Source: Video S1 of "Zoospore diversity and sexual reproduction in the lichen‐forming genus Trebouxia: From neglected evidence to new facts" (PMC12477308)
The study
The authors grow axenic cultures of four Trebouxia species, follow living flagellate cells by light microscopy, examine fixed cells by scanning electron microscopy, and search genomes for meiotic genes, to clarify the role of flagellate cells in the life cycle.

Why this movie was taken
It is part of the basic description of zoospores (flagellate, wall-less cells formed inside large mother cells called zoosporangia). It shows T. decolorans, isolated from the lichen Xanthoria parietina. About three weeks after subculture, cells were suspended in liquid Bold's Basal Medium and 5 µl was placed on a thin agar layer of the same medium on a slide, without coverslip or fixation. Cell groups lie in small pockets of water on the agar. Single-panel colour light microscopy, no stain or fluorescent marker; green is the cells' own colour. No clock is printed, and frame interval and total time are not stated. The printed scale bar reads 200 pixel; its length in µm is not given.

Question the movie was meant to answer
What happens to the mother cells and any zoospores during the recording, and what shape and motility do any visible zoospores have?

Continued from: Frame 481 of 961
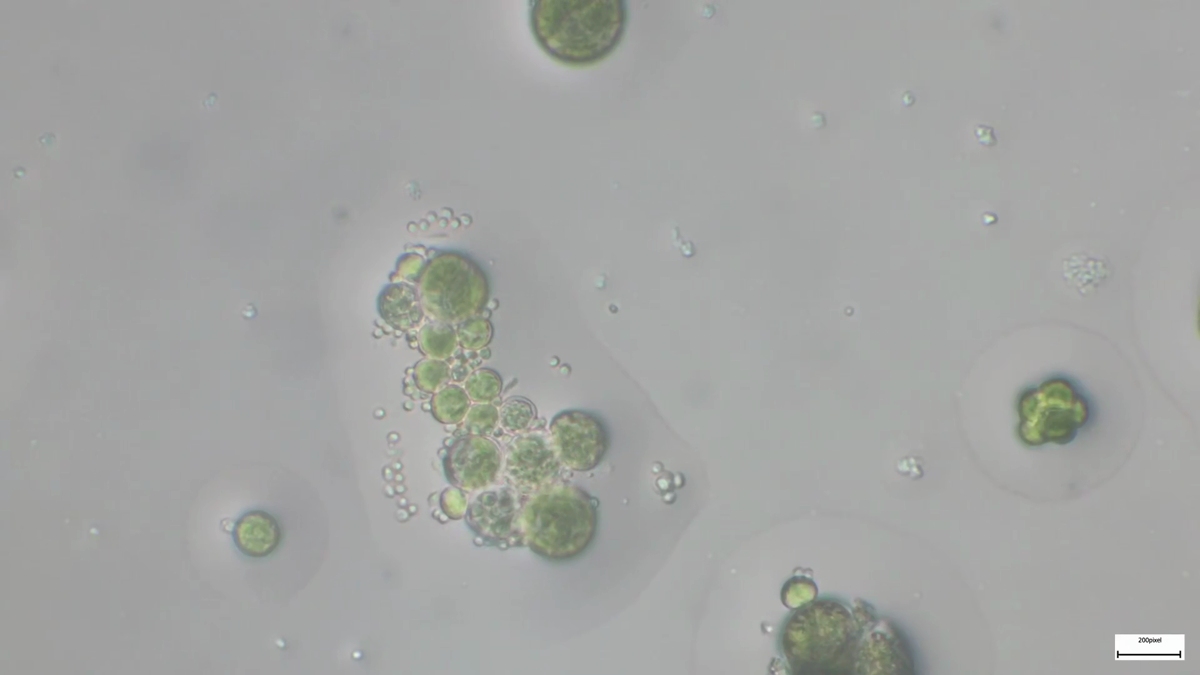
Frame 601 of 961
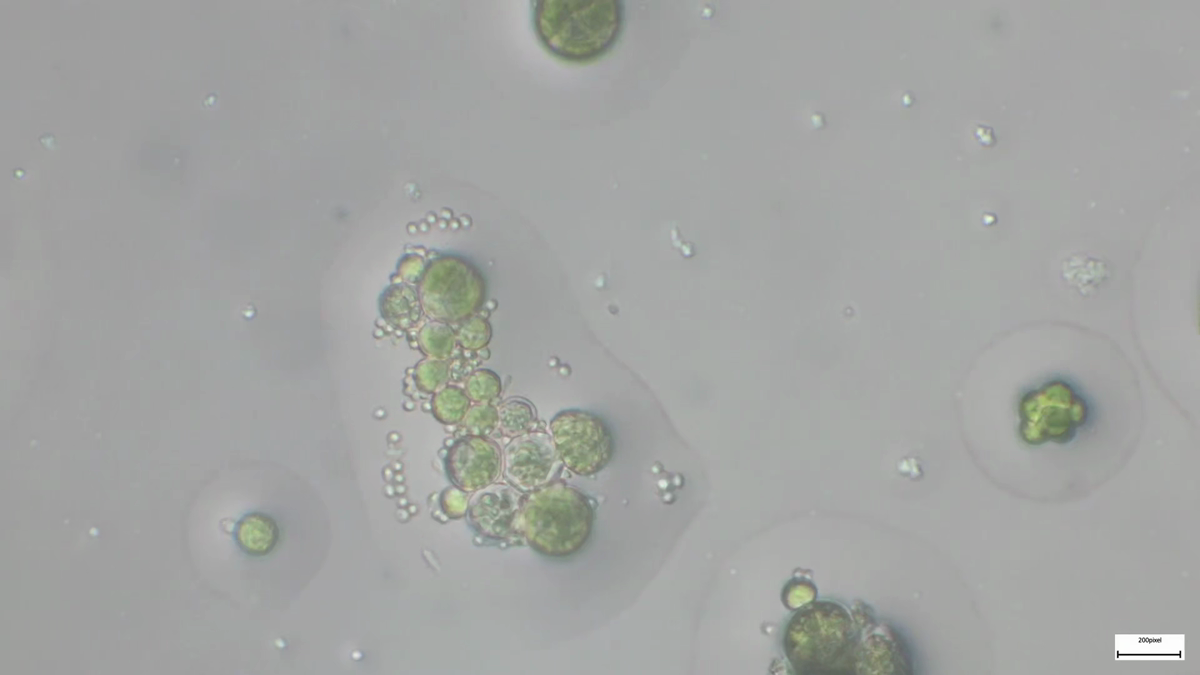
The zoosporangium continues to empty into the sac at its side. The granular cell at the cluster's right-hand end becomes conspicuously pale, its remaining contents drawing together into slim green bodies with clear space around them inside a sharp, persistent wall. Over the same period the mottled body beside it grows by roughly a quarter in outline and becomes packed with coarse, elongated units. One part losing contents while the part touching it fills fits a transfer of daughters from the mother wall into a thin sac better than two cells swelling separately. The large lower cell does not enlarge. The edge of the water pocket facing the sac moves slightly outward, probably pushed by the bulge. A small late change in focus sharpens the walls but does not explain the paling.

The slender rod swims around the far side of the cluster. It leaves the row of spheres at the upper end, passes down the flank facing the lone cell and ends below the lowest cells, its long axis mostly along its path. Spheres that stay put beside its route argue against flow. With no chloroplast or flagella resolved, it could be a bacterium or an edge-on zoospore from an earlier release. The second rod stays in place.

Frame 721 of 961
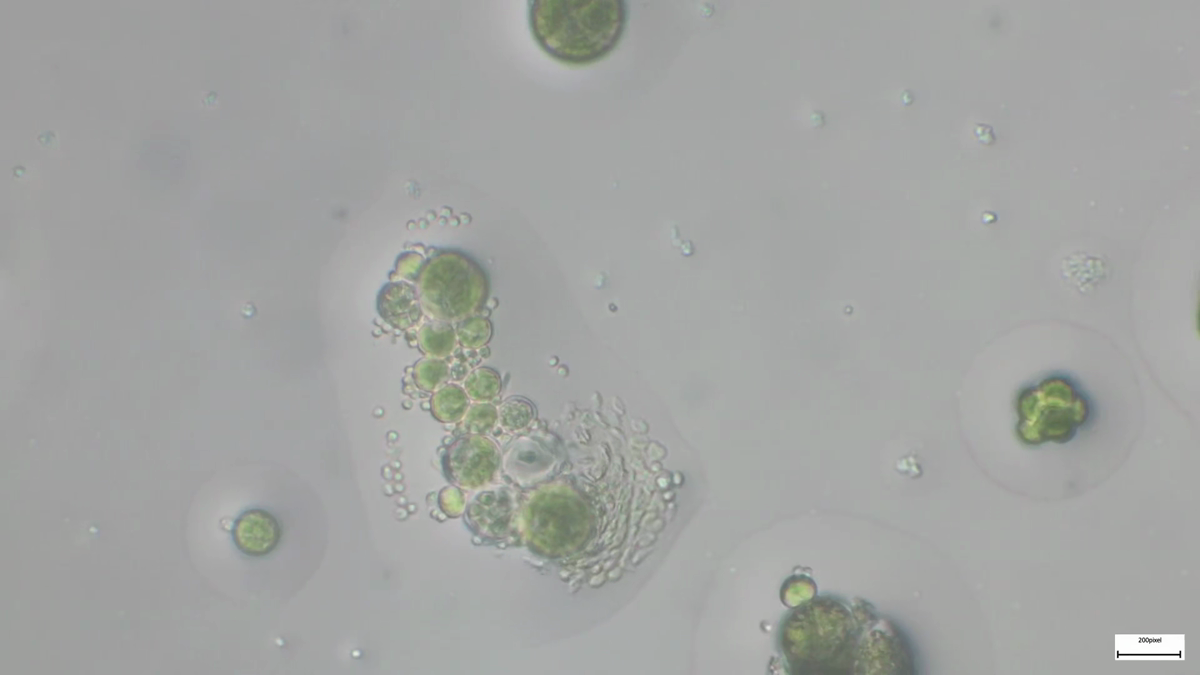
The zoosporangium releases its daughters in two steps. First the slim bodies left inside the pale mother wall line up toward its contact with the sac, and the mother wall keeps losing green as the sac lengthens into an oval crowded with elongated cells. This shows most clearly that the sac is being filled from the mother wall. Then, at about frame 672, the sac gives way on its free side. Dozens of cells reach the small clump of spheres within a few frames, and within about ten more they form a broad fan that stops short of the pocket's edge. The sac sinks as it empties and is gone by about frame 700, leaving no wall of its own, so its envelope was probably a thin layer or gel. Water uptake may drive the swelling and burst.

The released cells are spindle- to teardrop-shaped, pale green and apparently wall-less, as expected for zoospores. They lie in curved ranks that loosen slowly, and no flagella show. The round, folded mother wall remains in place, almost empty, with one or two dark green bodies still inside.

The travelling rod passes below the large lower cell and is reached by the swarm. It is straighter, thinner and about one and a half times as long as most zoospores, so a bacterium fits better.

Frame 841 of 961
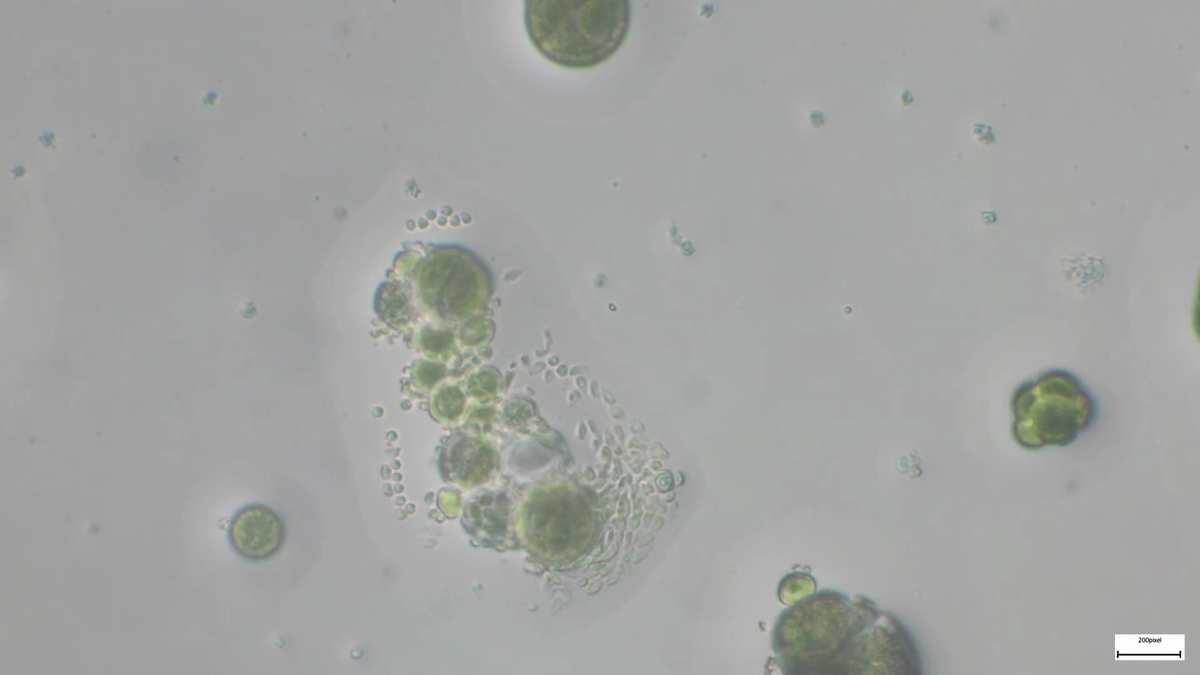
The last zoospore leaves the mother wall, and the swarm begins to spread through the pocket. The dark body still inside the pale, folded wall slides toward the side where the sac had been and is gone by about frame 735. A small rounded cell then lies just outside that side of the wall. The pale sac is therefore the emptied zoosporangium wall, with an opening on the release side.

The curved ranks then break up. Single cells work along the cluster's flank in changing positions and orientations, and by the end one has passed along the large upper cell and out into open water. Others move below the cluster's lower end, a few reaching its far corner. Neighbouring cells travel in different directions past a pair of spheres that never moves, which favours active swimming over flow. Most zoospores remain crowded on the release side and change little, and none clearly crosses the pocket's edge.

The cells are spindle- to teardrop-shaped and apparently wall-less, with flagella unresolved. The large mother cells look broader because focus changes during this stretch; they stay closed, so release is not synchronised across the culture.

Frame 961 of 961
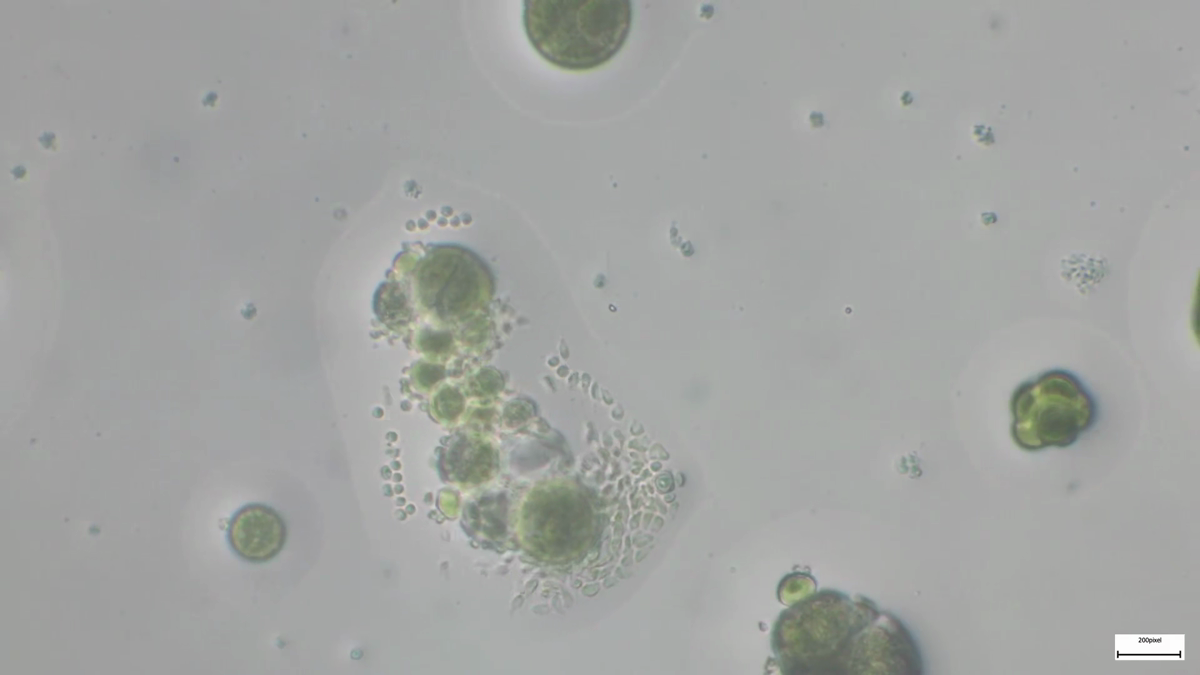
A minority of zoospores swim while most are coming to rest. One cell heads out from the large upper cell into open water, turns and returns to the cluster, while cells beside it move up the flank or stay still. Such a loop is hard to explain by flow and shows that at least some cells propel themselves. Others round the cluster's lower end and appear on the far flank, near the row of spheres. These are shorter and more tapered than the earlier rod, so they are probably zoospores.

Most of the swarm stays on the release side and barely moves. A chain of cells now runs from the pair of spheres back to the swarm, close to the pocket's edge, and its members mostly hold their places. Some look rounder, while others remain spindle- or teardrop-shaped. Flattened cells turning face-on could explain this, as could naked cells rounding up as they stop swimming; no wall formation is visible. The thin water near the edge probably holds them. The chain resembles the rows of pale spheres present from the start, which makes settled zoospores from an earlier release a plausible guess for those.

The emptied mother wall persists and no other mother cell opens. None of the zoospores is seen beyond the pocket, and flagella remain unresolved.

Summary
Trebouxia can divide its protoplast inside the mother wall into naked zoospores. Here one zoosporangium releases them in two steps. Up to about frame 300 nothing clearly changes. Then a dark green body pressed against a granular mother cell at the cluster's right slowly mottles and bulges. From 361 to 669 its outline area grows by about two thirds, while the granular cell loses more than half of its green, and slim daughters inside it line up toward their contact. The bulging body is therefore most probably a thin sac being filled from the mother cell. At about frame 672 the sac bursts on its free side, and dozens of zoospores fan out within roughly ten frames. The sac vanishes by about 700; the mother wall stays as a pale, folded shell, and its last zoospore is gone by about 735. From then to 961 some zoospores swim along the cluster and around its lower end, while most stay near the release side. No other mother cell opens.

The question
The movie answers this largely. One mother cell acts as a zoosporangium: it empties into a sac (361–669), the sac bursts (672), and the wall is left behind. The two coarse, granular cells first suspected, at the cluster's upper left and lower end, release nothing. The zoospores are pale green, apparently wall-less and spindle- to teardrop-shaped, some looking rounder by 961. Motility is present but confined: neighbouring cells move in different directions past fixed spheres, and one loops out into open water and back, which flow does not explain. Most cells barely move. Flagella are never resolved, and without a frame interval or µm scale I cannot give speed or size. No fusion is seen, so asexual zoospores are the natural reading, but the movie cannot by itself exclude unfused gametes. The slender rod that travels around the cluster before release (about 325–677) was probably a bacterium.

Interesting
1. Release goes through a sac, not by simple bursting of the mother wall. The sac was already there, small, at frame 1, so its first emergence is not shown and it could in principle be a second cell. Another recording of this species in the study shows the whole sequence, from small bulge to emptied wall. Confidence is fairly high for transfer, low for what the sac is made of and what drives it. Staining wall and mucilage during release, and varying the medium's osmolarity, would test this.

2. The zoospores are not seen beyond the pocket, and many line up near its edge. The slide method is itself known to confine the cells (PMC12835649), so this need not reflect weak swimming; in a lichen the water film could limit dispersal in the same way. Confidence is high for confinement, low for its cause. Vary film depth and track the cells.

3. Rows of motionless pale spheres are present from the start, and late in the movie released cells form a similar, nearly still chain. The spheres could be zoospores settled after an earlier release, though bacteria or other particles remain possible. Confidence is low. Chlorophyll autofluorescence, calcofluor wall staining and longer tracking of released cells would distinguish these.

